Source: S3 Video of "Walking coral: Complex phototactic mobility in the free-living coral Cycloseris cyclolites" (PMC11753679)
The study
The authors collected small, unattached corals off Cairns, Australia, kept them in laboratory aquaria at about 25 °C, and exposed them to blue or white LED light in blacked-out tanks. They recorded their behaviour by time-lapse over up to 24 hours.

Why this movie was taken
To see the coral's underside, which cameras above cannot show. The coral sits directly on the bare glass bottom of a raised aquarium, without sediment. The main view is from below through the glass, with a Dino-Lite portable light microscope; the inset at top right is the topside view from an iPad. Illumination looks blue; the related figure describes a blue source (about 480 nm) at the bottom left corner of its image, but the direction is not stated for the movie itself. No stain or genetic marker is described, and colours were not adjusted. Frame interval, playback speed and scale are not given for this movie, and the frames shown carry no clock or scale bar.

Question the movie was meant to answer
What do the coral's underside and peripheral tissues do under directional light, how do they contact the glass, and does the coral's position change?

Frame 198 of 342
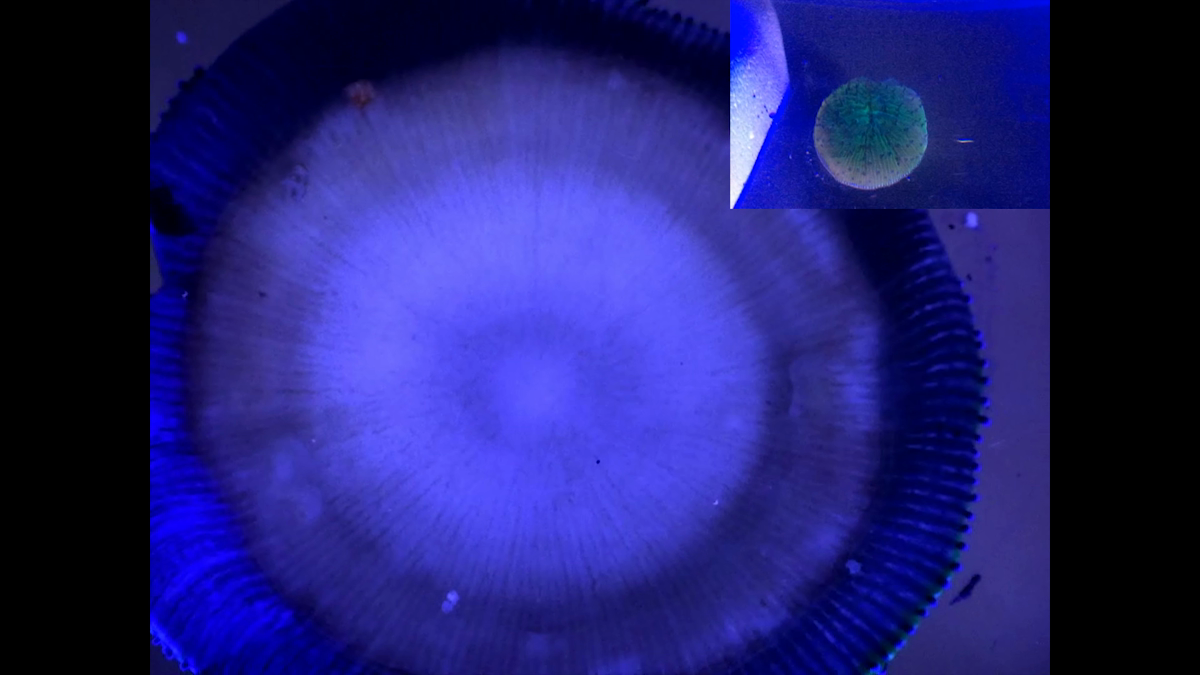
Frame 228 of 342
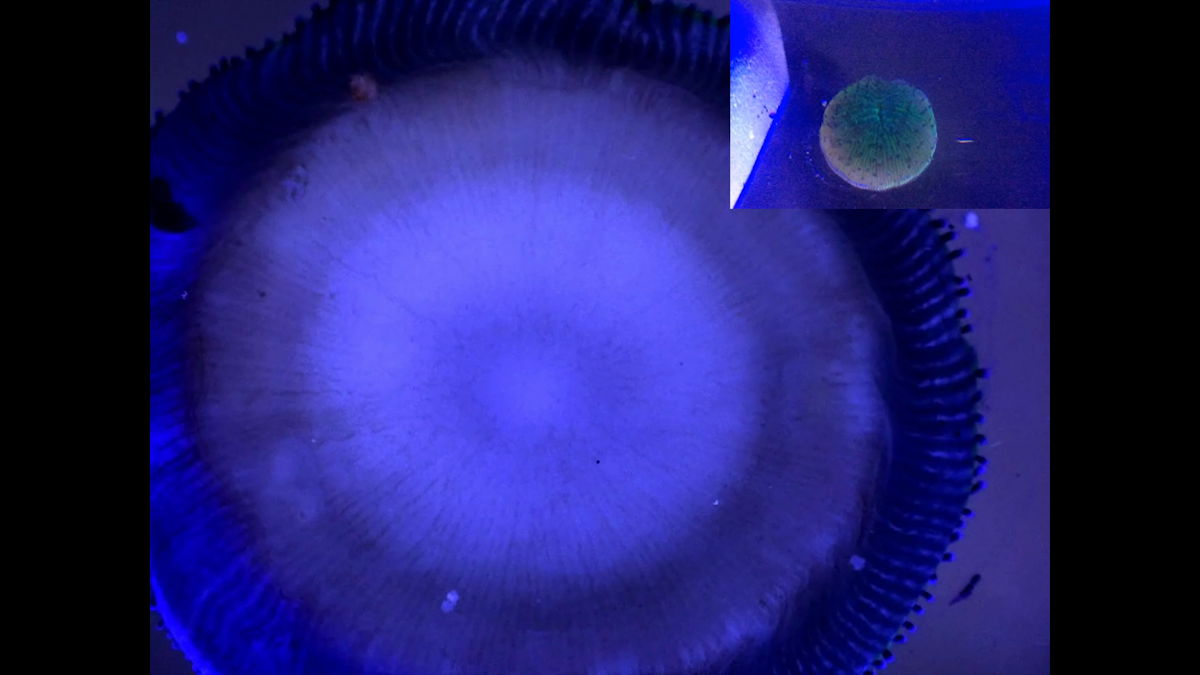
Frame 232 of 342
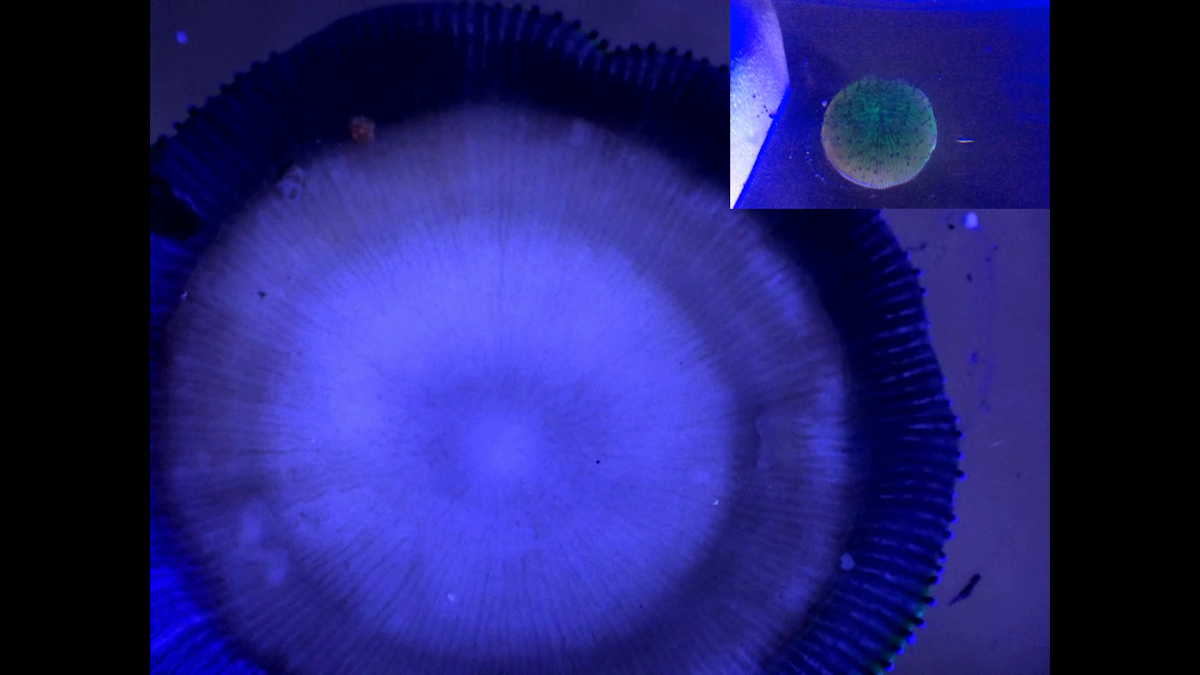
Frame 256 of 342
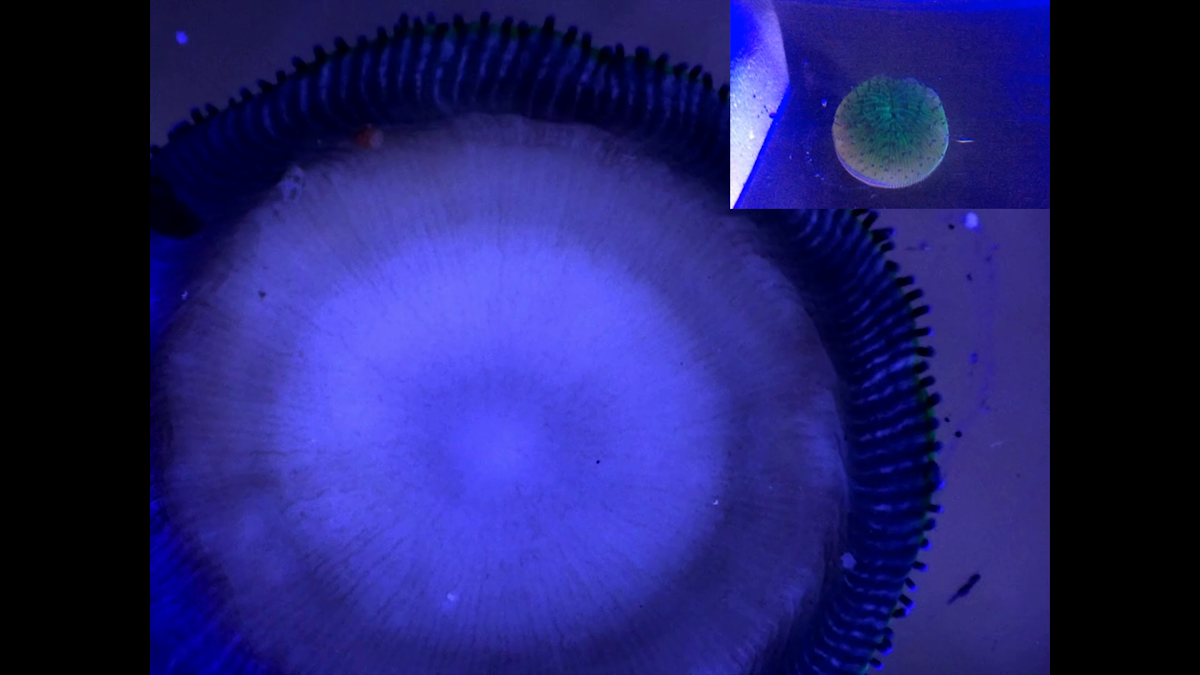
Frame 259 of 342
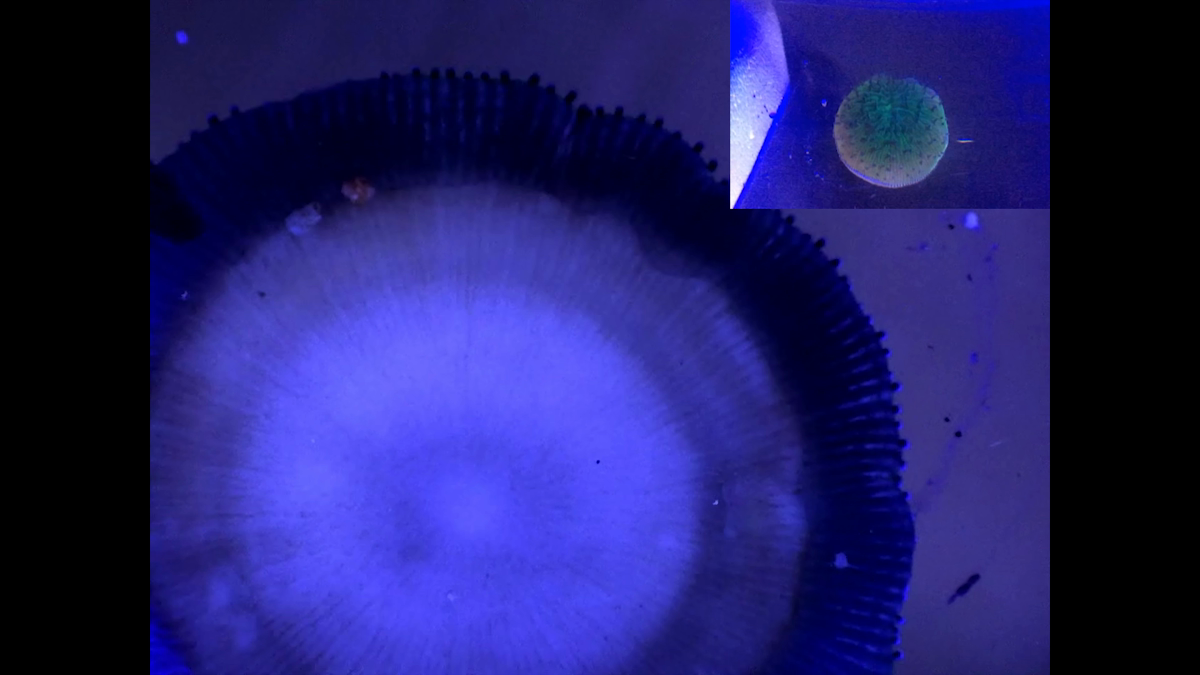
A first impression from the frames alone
The arc of residue left on the glass matches the coral's original resting margin. Seen: as the coral moves away, a faint curved line with specks is exposed (clear from about 232, fullest at 342), with another short strand on a separate part of the trailing side. By eye both lie close to the outline the margin occupied in frame 1, and part is already visible there. No comparable arcs are evident at the later rest positions. Inference: the residue may be mucus and swept debris gathered at the edge during the long stationary period, so a footprint of the resting contact line rather than a trail laid during sliding. Corals do clear sediment outward with cilia and mucus, but composition is not shown here.

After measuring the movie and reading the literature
Part of coral's debris ring predates recorded pulses
In one film of one coral, 4 of 5 specks that could be checked in the exposed part of its debris ring were already on the glass in the first frames, so the recorded pulses did not make that part.

Three tests that the resting-edge idea needs cannot be done here: clean glass filmed from placement, a stain for mucus, and short against long rests. A fourth, exact agreement with the frame 1 edge, came out against it.

As this coral moves off, it uncovers a faint curved line of film and specks, with a shorter strand at upper left. They are real and stay still. The paper already reports them, labels one 'Ring' in Fig 4D, and says pulsing leaves such rings.

What can be added is a date for one part. Of five dark specks just outside the frame 1 edge, four were already in place in frames 1-4; random glass passes the same test 2.4% of the time. The paper's resting-state panel, Fig 4A, shows the same white grains and specks. So the recorded pulses did not make that part. Unrecorded earlier pulsing might have, and the parts hidden under the coral cannot be dated. Persistence is not special to the ring: three of three specks farther out were also there from the start.

The fit to the starting edge is loose. The arc runs 21-27 pixels outside it at right, crosses it, and ends 21-29 inside at lower right, roughly 0.8 mm either way. The starting outline scores above 96% of placements, but one shifted up and right does better (1.71 against 1.23-1.35). That is backwards along the later travel, hinting at an earlier position about a millimetre behind. The size of the shift changes with the fragments used, so it remains a hint.

Later edges look bare. Of seven traced trailing edges between frames 228 and 318, none has clearly raised residue: 1.5-4.2% of pixels against 3.5% for glass and 13.3% along the frame 1 edge. A looser outline test for frame 228 was less clear (percentile 0.70-0.92). Each stop was brief, so this does not show that pulsing never leaves a ring.

I judge pre-existence of the exposed part about 95% likely. That it gathered at the edge during an early rest is about 50%: placement, earlier pulsing and chance dirt remain possible. This is one coral in one movie; the two others opened show no underside. Contact footprints are known in Hydra. The gain is a correction to how one labelled ring was read.

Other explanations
1. Pulsing leaves rings (the paper), but before recording: about 25%. For: the arc lies outside the deflated frame 1 edge at right, as an earlier inflated edge could. Against: 0 of 7 later edges left comparable residue, though each was brief.
2. Recorded pulsing made the ring: below 5% for the exposed part (4 of 5 specks precede it); open for the parts covered in frame 1, which could have been added or moved during the movie.
3. Trace of placing or nudging the coral: about 12%. Nothing tests it; Methods mentions a 6-hour acclimation for the light trials, not stated for this film.
4. Pre-existing dirt or an outer-face mark with chance alignment: about 10%. For: 3 of 3 off-arc specks persist as well and the glass face is not settled. Against: the arc follows the animal's curve over much of the right side and scores above most placements.
5. Trail laid while sliding: below 5%. The line does not follow the down-left travel.

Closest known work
Nearest, opened: PMC11753679, the source. Same ring, same movie; it attributes the ring to pulsing. Left as new: only the dating (4 of 5 specks precede the recorded pulses) and 0 of 7 later edges with residue.
PMC9589958 (opened): Hydra leaves an adhesive footprint where its basal disc was attached; lectin-stained and disc-wide, not a debris rim.
PMC4830954 (opened): free-living Deltocyathoides moves by expanding and contracting peripheral tissue; the passages read report no glass ring.
PMC5040398 (abstract only): mucus and cilia clear sediment in coral larvae; analogy only.
Yamashiro and Nishihira 1995: rings in sand, known only as cited in PMC11753679, original not read.

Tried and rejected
First segmentation failed because the pale disc resembles glass. Broad offset profiles around traced edges were unconvincing because neighbouring edges share the same specks. The first translation search omitted zero shift and was rerun. An exact earlier position is not claimed: fits depend on the fragments, and the inset hides part of the frame 1 edge, which was interpolated. Window correlation does not separate arc from other glass cleanly; the single control patch in a check (0.19, but 0.45-0.52 in later windows) made it look cleaner than it is. Persistence alone is not special to the ring.

